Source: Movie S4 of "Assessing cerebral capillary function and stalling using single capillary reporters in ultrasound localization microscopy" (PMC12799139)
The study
The authors inject gas microbubbles (Definity) into the tail vein of isoflurane-anaesthetised mice and image the brain by fast ultrasound through intact skin and skull. Individual bubbles carried by the blood are located and followed, to ask whether one bubble's trajectory can tell where it is in the vascular tree.

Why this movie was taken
It shows one tracked microbubble in vivo, from the part of the study on untreated wild-type C57BL/6 mice (the caption does not state the animal, brain region or probe). Two panels show the same field and track. The grey background appears to be the ultrasound image after tissue clutter is filtered out. Dots are the bubble's successive positions, left on screen as a trail. Left: colour is speed, 0 (dark blue) to 10 mm/s (dark red). Right: colour is time, 0 (green) to 0.6 s (yellow). The printed clock runs from 0.00 to 0.62 s; the paper gives about 1,000 ultrasound frames per second. Scale bar 500 µm. The image is a 2D projection of a slice.

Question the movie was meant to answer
What path does a single microbubble take, and how does its speed vary along it?

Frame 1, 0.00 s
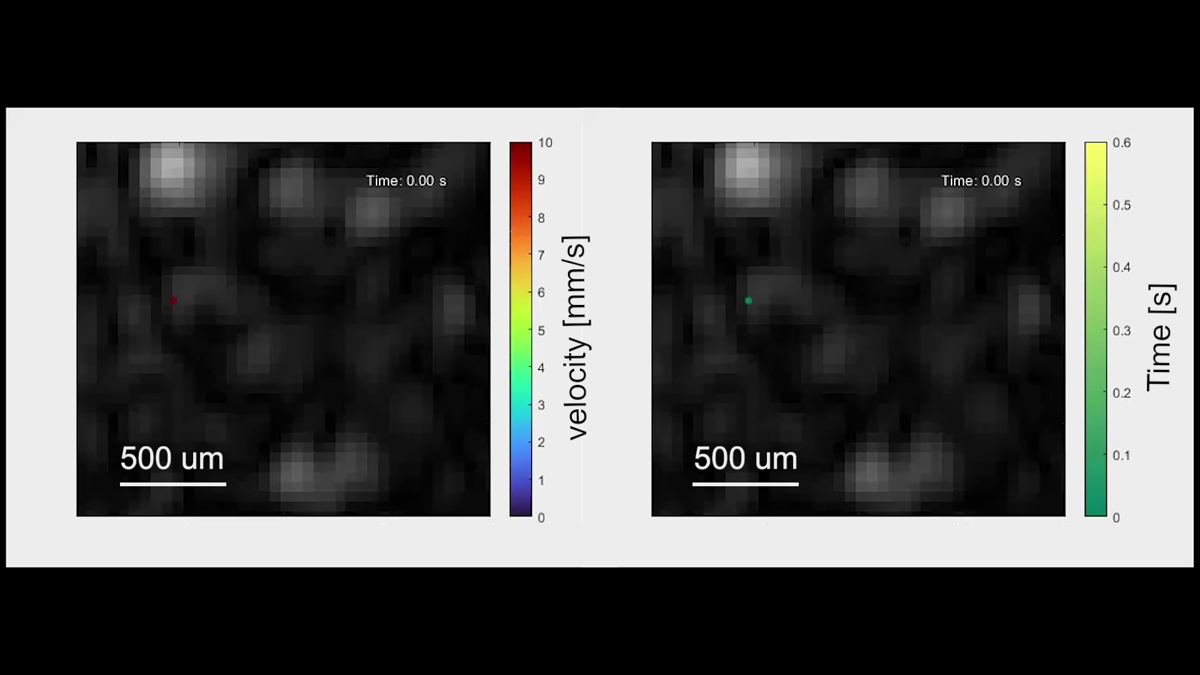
The system is the blood circulation of a living mouse brain. Arterioles carry blood from the surface into the tissue and branch into a mesh of capillaries only a few micrometres wide, where oxygen and nutrients leave the blood; venules then collect it. In other work, blood moves at several millimetres per second or more in penetrating arterioles, falls to around a millimetre per second or less in capillaries because the flow is shared among so many parallel branches, and rises again as venules merge. Definity bubbles are roughly the size of a red cell or smaller and stay inside vessels, so one bubble can report the speed and route of the blood carrying it. The experiment asks whether that record reveals which kind of vessel it is in.

At the start, the tracked bubble has a single position, assigned a speed at or above the 10 mm/s limit of the scale. This fits a feeding arteriole, though a larger venule could also flow this fast, and a first-point estimate may be poor. Direction is not yet known. The surrounding echoes, spread over hundreds of micrometres by diffraction, are probably other bubbles in neighbouring vessels; vessel walls are not visible.

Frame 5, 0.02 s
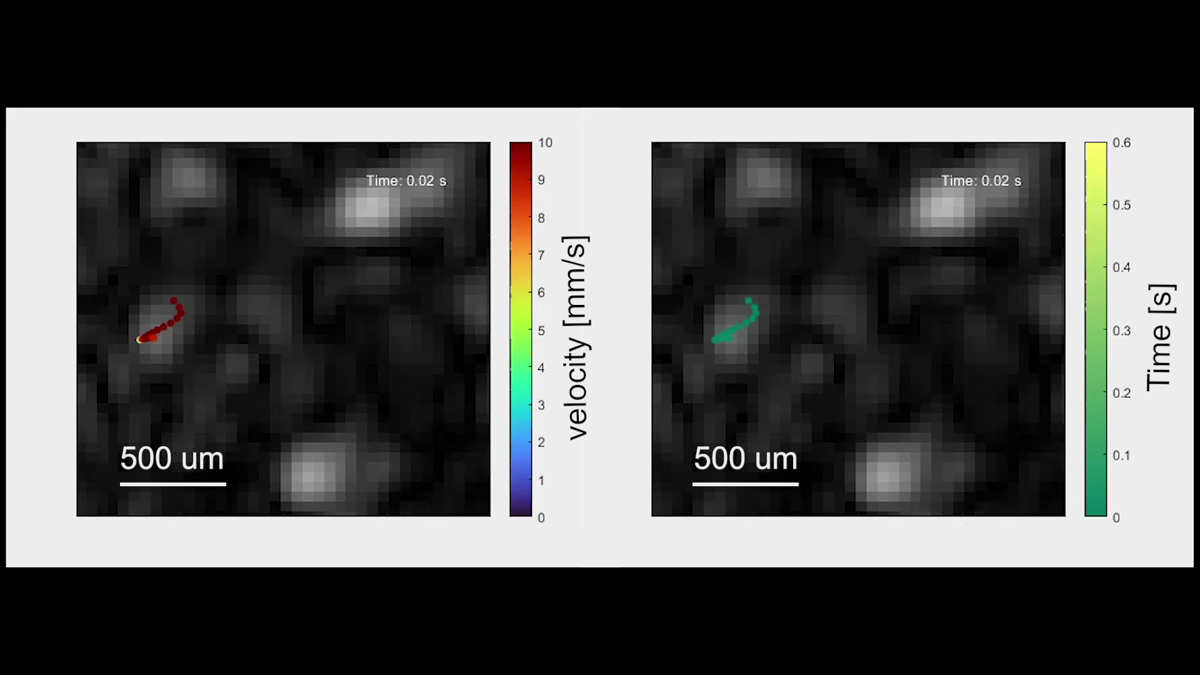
The track begins with a very fast leg that may not belong to the blood vessel the bubble is in now. It covers about 320 µm round a bend in roughly 0.01 s, near 30 mm/s, several times the average of 5.6 mm/s for cortical arterioles in mice (PMC10362155). Only a larger artery or vein, or a tracking error, would give this. No distinct echo lies under this leg, and echoes as bright occur in many other places in the field.

The successive positions then crowd together as the assigned speed falls to about 6–7 mm/s, and the latest points double back beside the first leg for several tens of micrometres, now with a visible echo beneath them. A bubble that reached a sharp turn or branch would look like this, and so would a vessel curving through the slice thickness. True backflow is less likely, since this interval is much shorter than a mouse heartbeat. A tracker that joined a false or different bubble to this one at the turn is at least as likely. The brief dip in speed does not show entry into a capillary.

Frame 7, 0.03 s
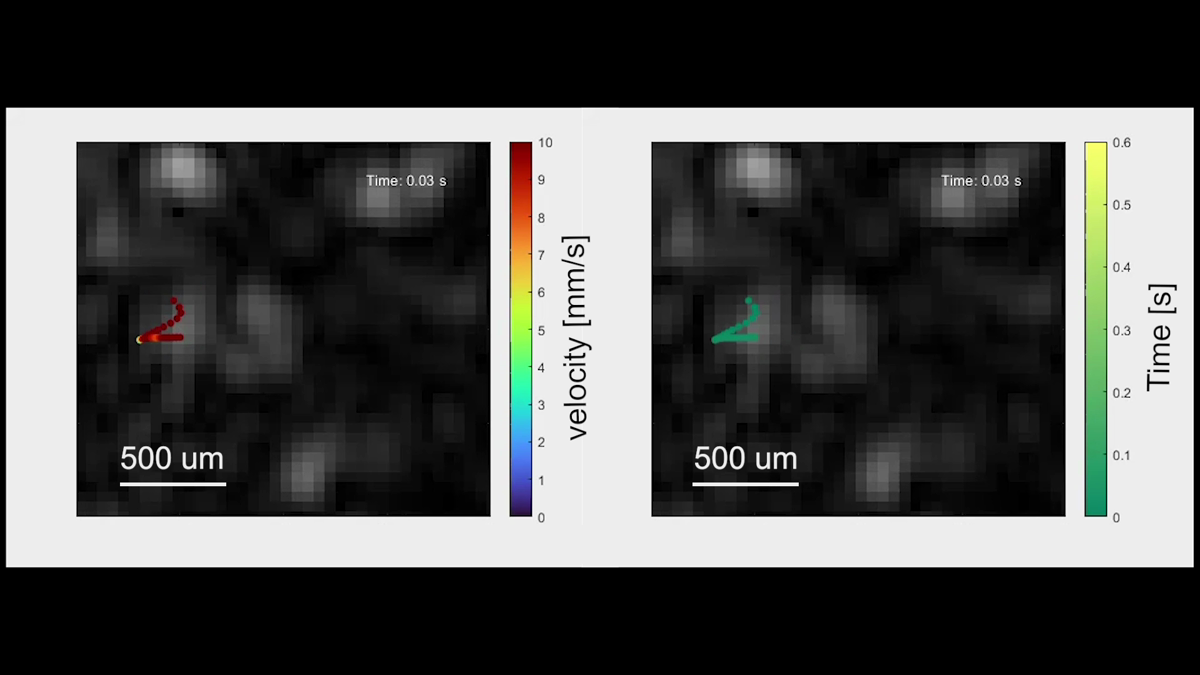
The blood now carries the bubble away from the sharp turn along a nearly straight path, and it is fast again. The new leg has lengthened to about 200 µm, with roughly 130 µm added in about 0.01 s, near 12 mm/s. The assigned speed returns to the top of the scale, and a broad echo shifts along with the track, so this leg has support that the first one lacked. The slowing at the turn was brief and did not mark entry into a capillary, where the bubble should have stayed slow.

The outgoing leg diverges from the first one at an acute angle instead of retracing it, which weakens true backflow further. A hairpin bend or branch within an arteriole or sizeable venule is possible. However, the speed more than halves between the two legs and only the second has an echo moving with it, so the two legs may be different objects joined by the tracker. Only the second leg is a fair guide to the vessel.

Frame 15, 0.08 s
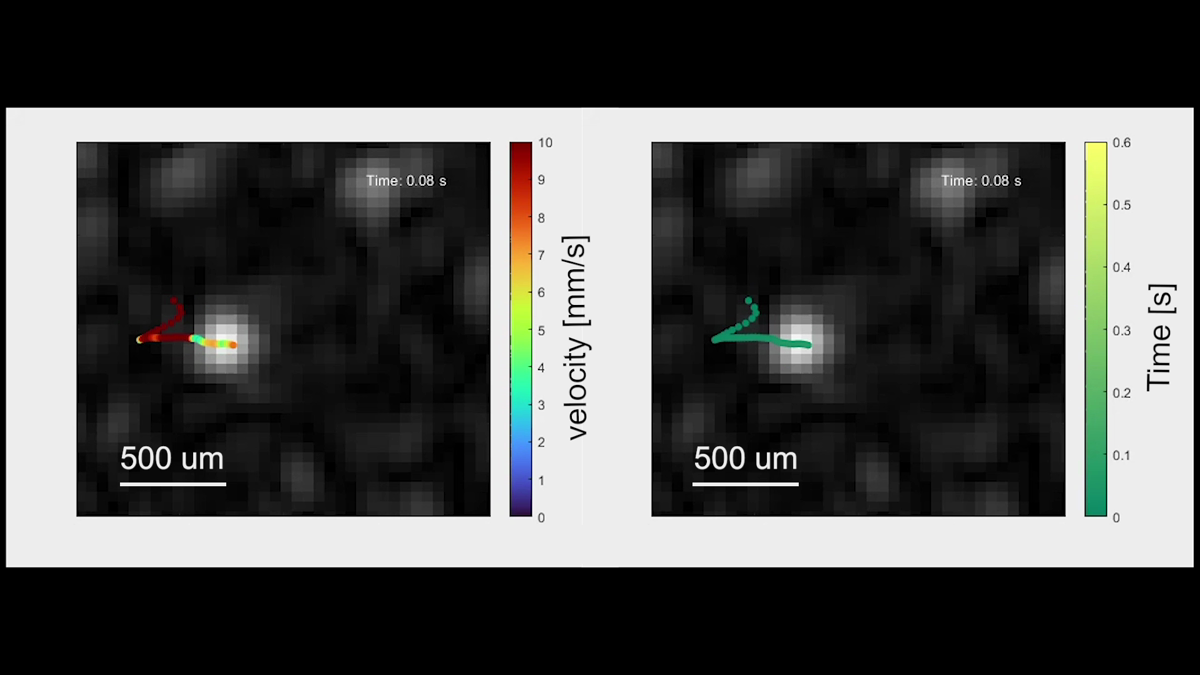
The blood now carries the bubble more slowly, at a pace typical of a cortical arteriole. The track advances roughly 250 µm in about 0.045 s, averaging 5–6 mm/s; in other work arterioles of the mouse cortex average 5.6 mm/s and capillaries about 1 mm/s (PMC10362155). Assigned speed drops from the top of the scale to about 4 mm/s at a slight bend, then varies between about 5 and 8 mm/s along a nearly straight path. Unlike the brief dip at the sharp turn, this lower speed lasts, so the bubble has probably entered a smaller arteriolar branch where the flow is divided. A vessel tilting out of the slice could give the same drop, and a venule is not excluded. The swings within this stretch are shorter than a heartbeat, so they probably reflect vessel tilt or position error more than pulsation.

The bubble's echo becomes bright and compact and advances with the track, so this part is well supported.

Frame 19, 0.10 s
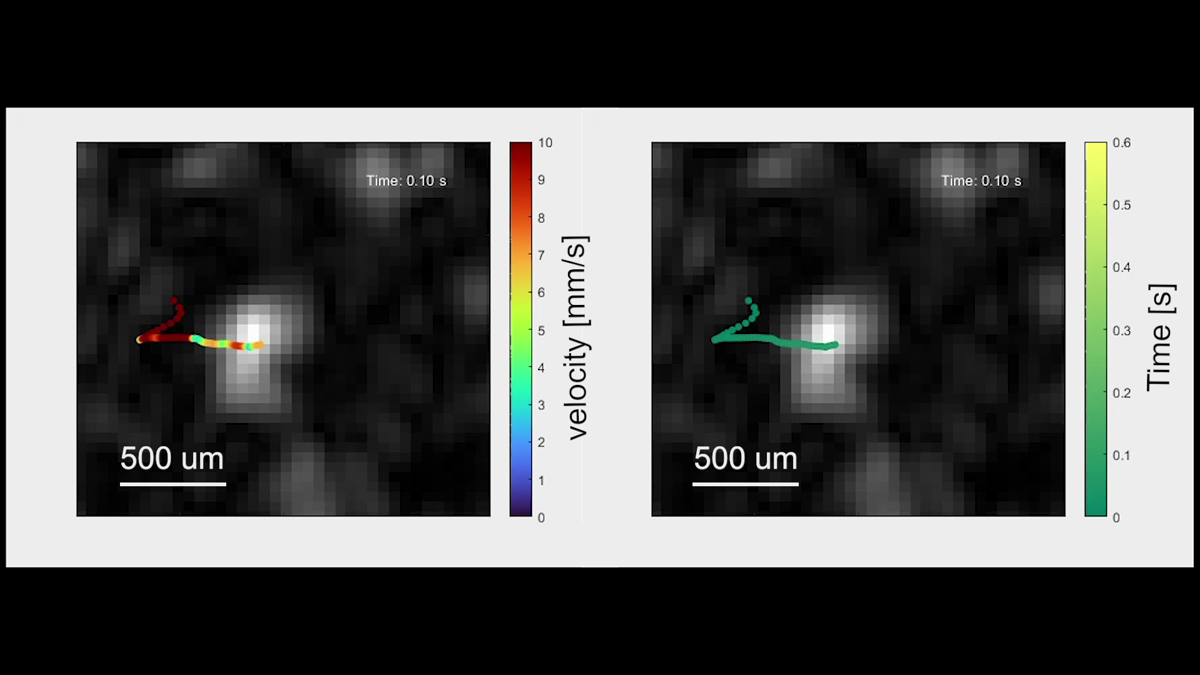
The blood keeps carrying the bubble forward along the same nearly straight vessel, with no sign yet of capillary entry. The track gains roughly 130 µm in about 0.02 s, averaging near 6 mm/s, much as in the previous interval. This persistence supports a smaller arteriolar branch, though a venule would fit too. Within the stretch, assigned speed rises to about 8–9 mm/s, drops to about 4 at a slight bend, and recovers to about 7. A vessel tilting through the slice could produce that swing, as could position error; a real slowing at a branch is possible but would have to be very brief.

The echo, compact before, now stretches across the path and gains a second lobe to one side. Probably another bubble is passing in a nearby or overlapping vessel, unresolved from the first. Overlapping echoes can pull the estimated position, so the newest bend and speeds are less secure than those just before.

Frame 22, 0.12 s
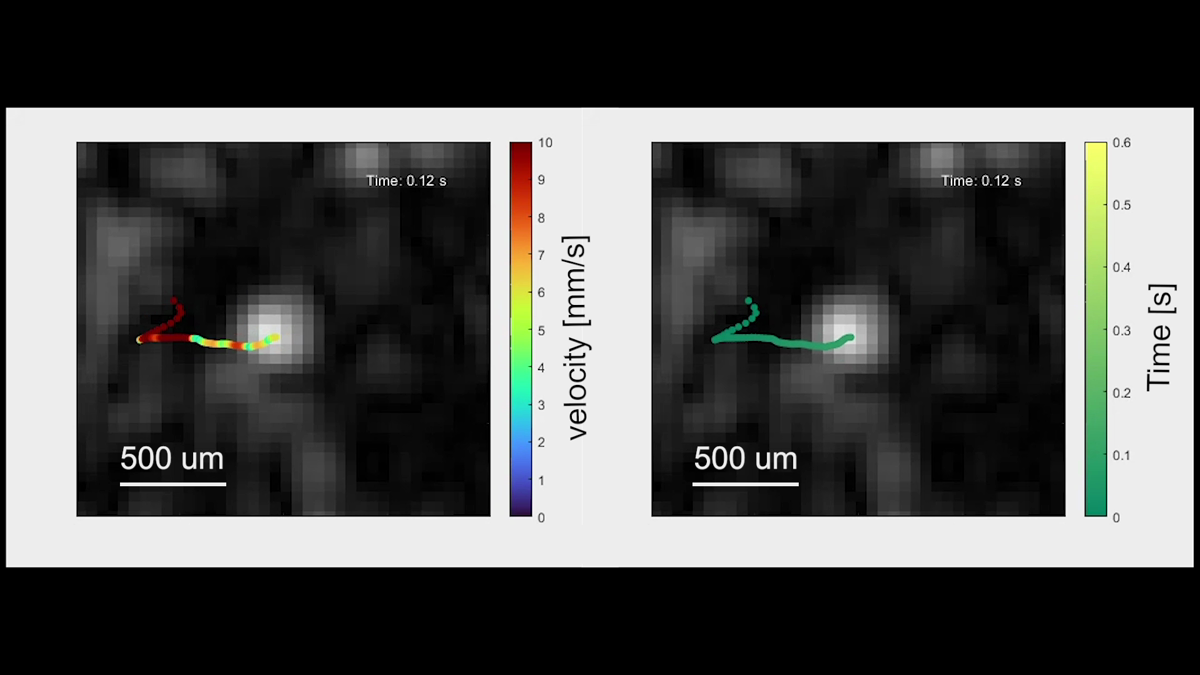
The blood carries the bubble round a gentle curve in the same vessel, a little more slowly than before. The track gains roughly 80 µm in 0.015–0.02 s, averaging about 4.5 mm/s, while the assigned speed falls from about 7 to 4 mm/s and recovers to about 6. This is too fast for a mid-network capillary, but the first capillary branches off cortical arterioles average 4.3–4.7 mm/s in other work (PMC10362155, PMC6971292). A small arteriole or such a first branch both fit, with a venule not excluded. The modest slowing could reflect flow divided at a branch, but the curve may also turn the vessel out of the slice and hide part of the motion. The quick recovery argues against a lasting step down in vessel size.

The second lobe fades and leaves a compact echo that advances with the track, as expected if another bubble had briefly overlapped this one and then moved away or dimmed. Because the curve continues after they separate, the bend I doubted is now more likely to be real vessel shape.

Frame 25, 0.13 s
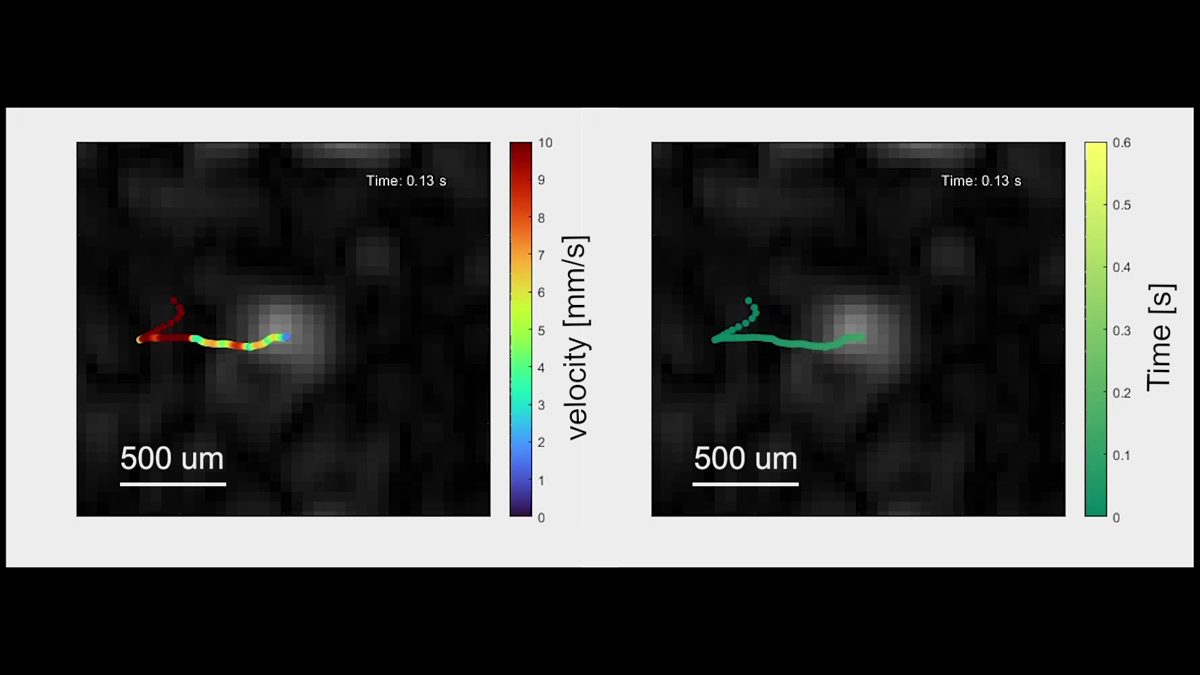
The blood is now slowing the bubble more than at any earlier point, bringing it close to capillary-like speeds. The track gains only about 50–60 µm in roughly 0.015 s, and most of that comes early. The assigned speed steps down from about 5–6 to near 2 mm/s, and the last positions nearly pile up. The bubble may be leaving the small arteriolar branch for a precapillary vessel or the first capillary segments, where flow is shared among more parallel paths. The speed is still above typical capillary values, and earlier dips recovered, so a vessel turning out of the slice remains possible. Only a lasting slow stretch would separate the two.

The slowing begins while the echo is still bright and compact, so overlap with another bubble is a less likely cause. The echo then dims and broadens, but neighbouring echoes fade too, so this is probably not specific to the bubble. It does make the very last positions less secure.

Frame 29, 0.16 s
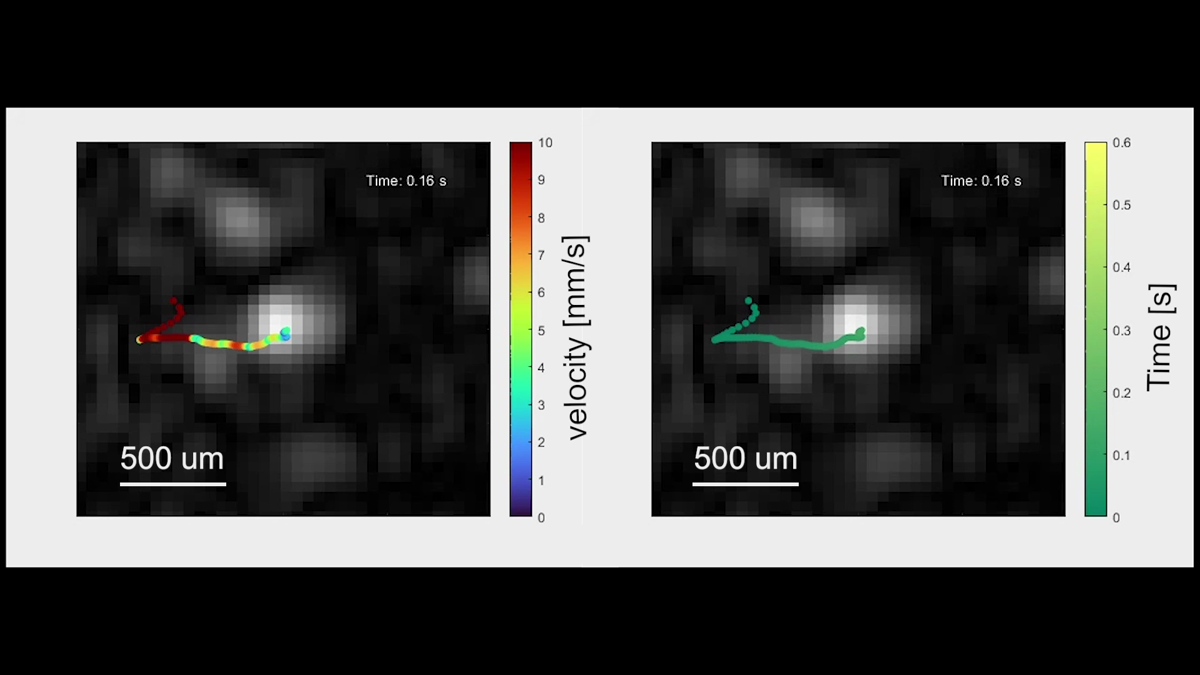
The blood has now nearly stopped carrying the bubble forward. In about 0.025 s the track gains only about 30 µm net, close to 1 mm/s, after covering hundreds of micrometres in earlier intervals. The slow stretch has outlasted the earlier dips, so entry into a precapillary or capillary segment is now more likely. The bubble first lingers at the end of the fast path and backs up slightly, then edges away at nearly a right angle to it, as expected at a branch into a narrow, winding vessel.

Assigned speeds are mostly about 1–2.5 mm/s, ending near 3–4. Over such small steps, position error can inflate speed and create false reversals, so neither the backing up nor the final rise is secure.

The echo stays almost in place and becomes bright and compact, making loss of the bubble unlikely. A vessel running across the slice could still hide real motion. The pause is too short to call a capillary stall.

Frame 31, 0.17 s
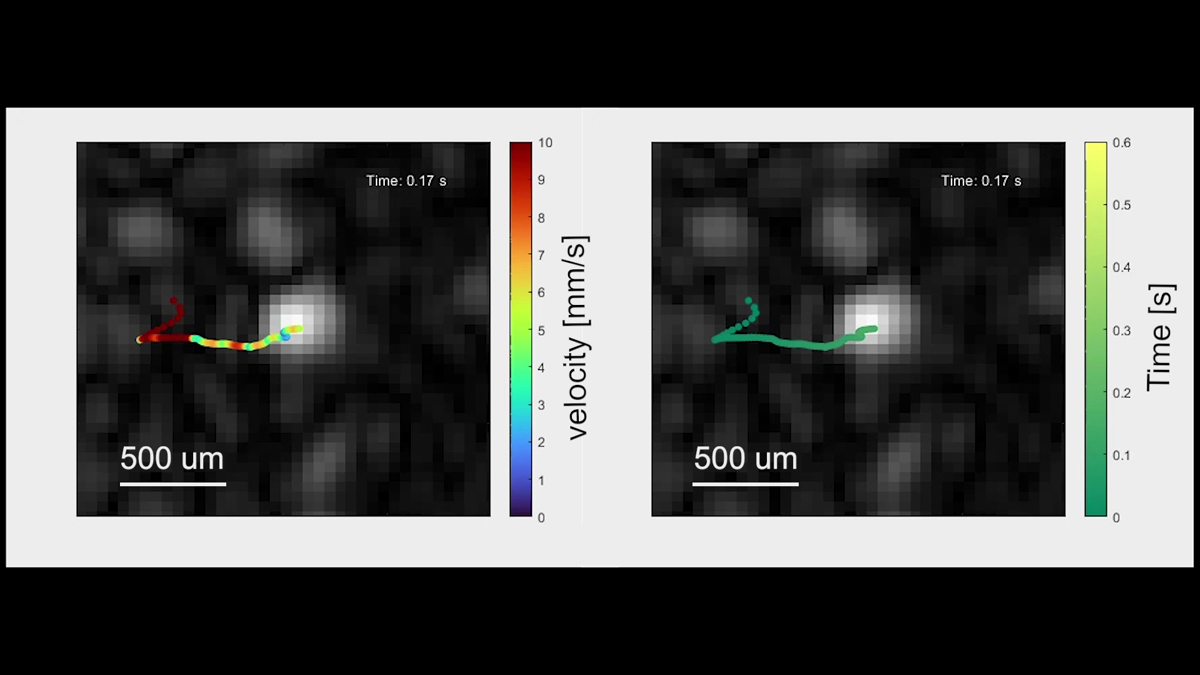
The blood is carrying the bubble forward again at several millimetres per second. The track gains about 60–70 µm in roughly 0.01 s, averaging between 5 and 6 mm/s, with assigned speeds of about 5–6. The near pause lasted only about 0.03–0.04 s. Such a speed is well above the capillary average but close to the 4.3–4.7 mm/s of the first capillary branch off an arteriole in other work (PMC10362155, PMC6971292). Entry into a slow capillary is therefore unlikely so far, while a small arteriole or a first branch both remain open.

The bubble leaves its small sideways step and resumes nearly its earlier direction, slightly offset from the old path. The vessel probably jogs through the slice thickness here, hiding much of the motion, and then returns to the imaging plane. A brief hold-up at a branch point is possible, while heartbeat pulsation alone would be unlikely to cut the speed so deeply. A venule remains possible.

The bright, compact echo moves forward with the track, so this recovery, and the rise that began it, are better supported than the apparent backing up.

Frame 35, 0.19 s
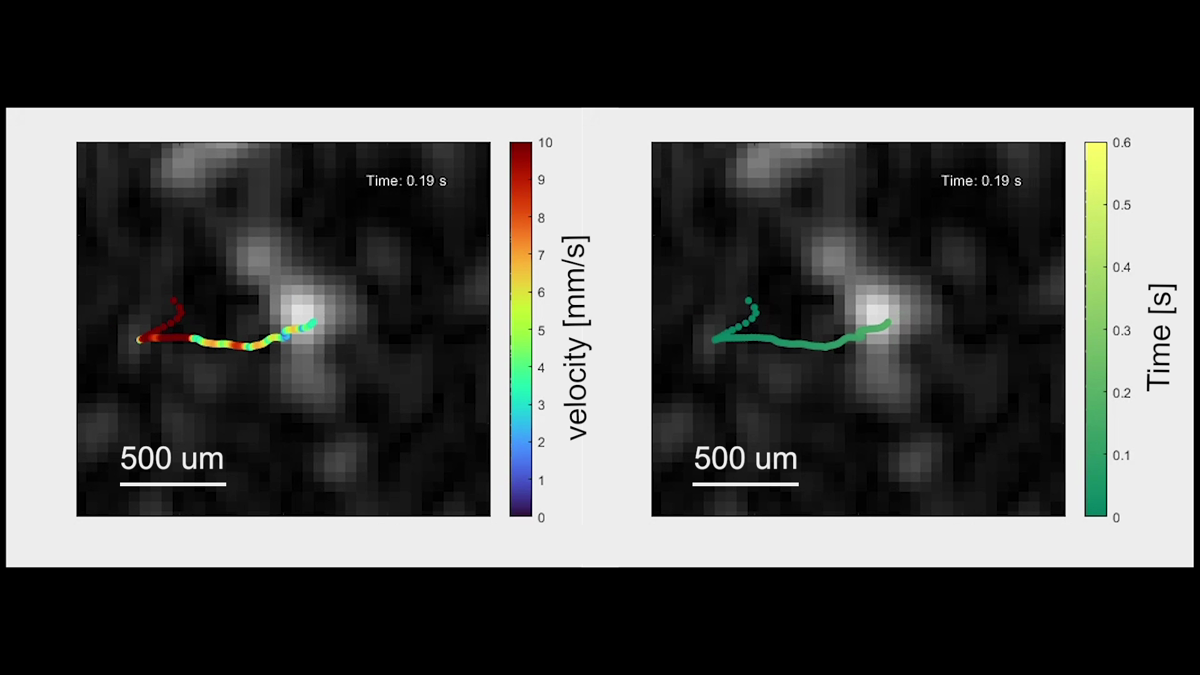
The blood keeps carrying the bubble forward, but the burst at 5–6 mm/s has not lasted. The track gains about 70 µm in roughly 0.02 s, averaging 3–4 mm/s, in fairly even steps. Assigned speed briefly touches about 2 mm/s, then settles near 3.5–4, but the even advance makes that dip more likely position error than a real hold-up.

The path bends gently to one side. A vessel curving partly out of the slice could explain the slower pace, as could flow divided at another branch. Either way, this is still faster than an average capillary. A small arteriole or a first precapillary branch fits best, and a venule remains possible.

The echo dims along with its neighbours, then returns stretched across the path, nearly joining other echoes, so another bubble probably overlaps this one. Its brightest part lies beside the newest positions, but by the same roughly 60 µm, in the same direction, as before the stretching. That offset is therefore probably a display mismatch, and the bend is supported apart from fine detail.

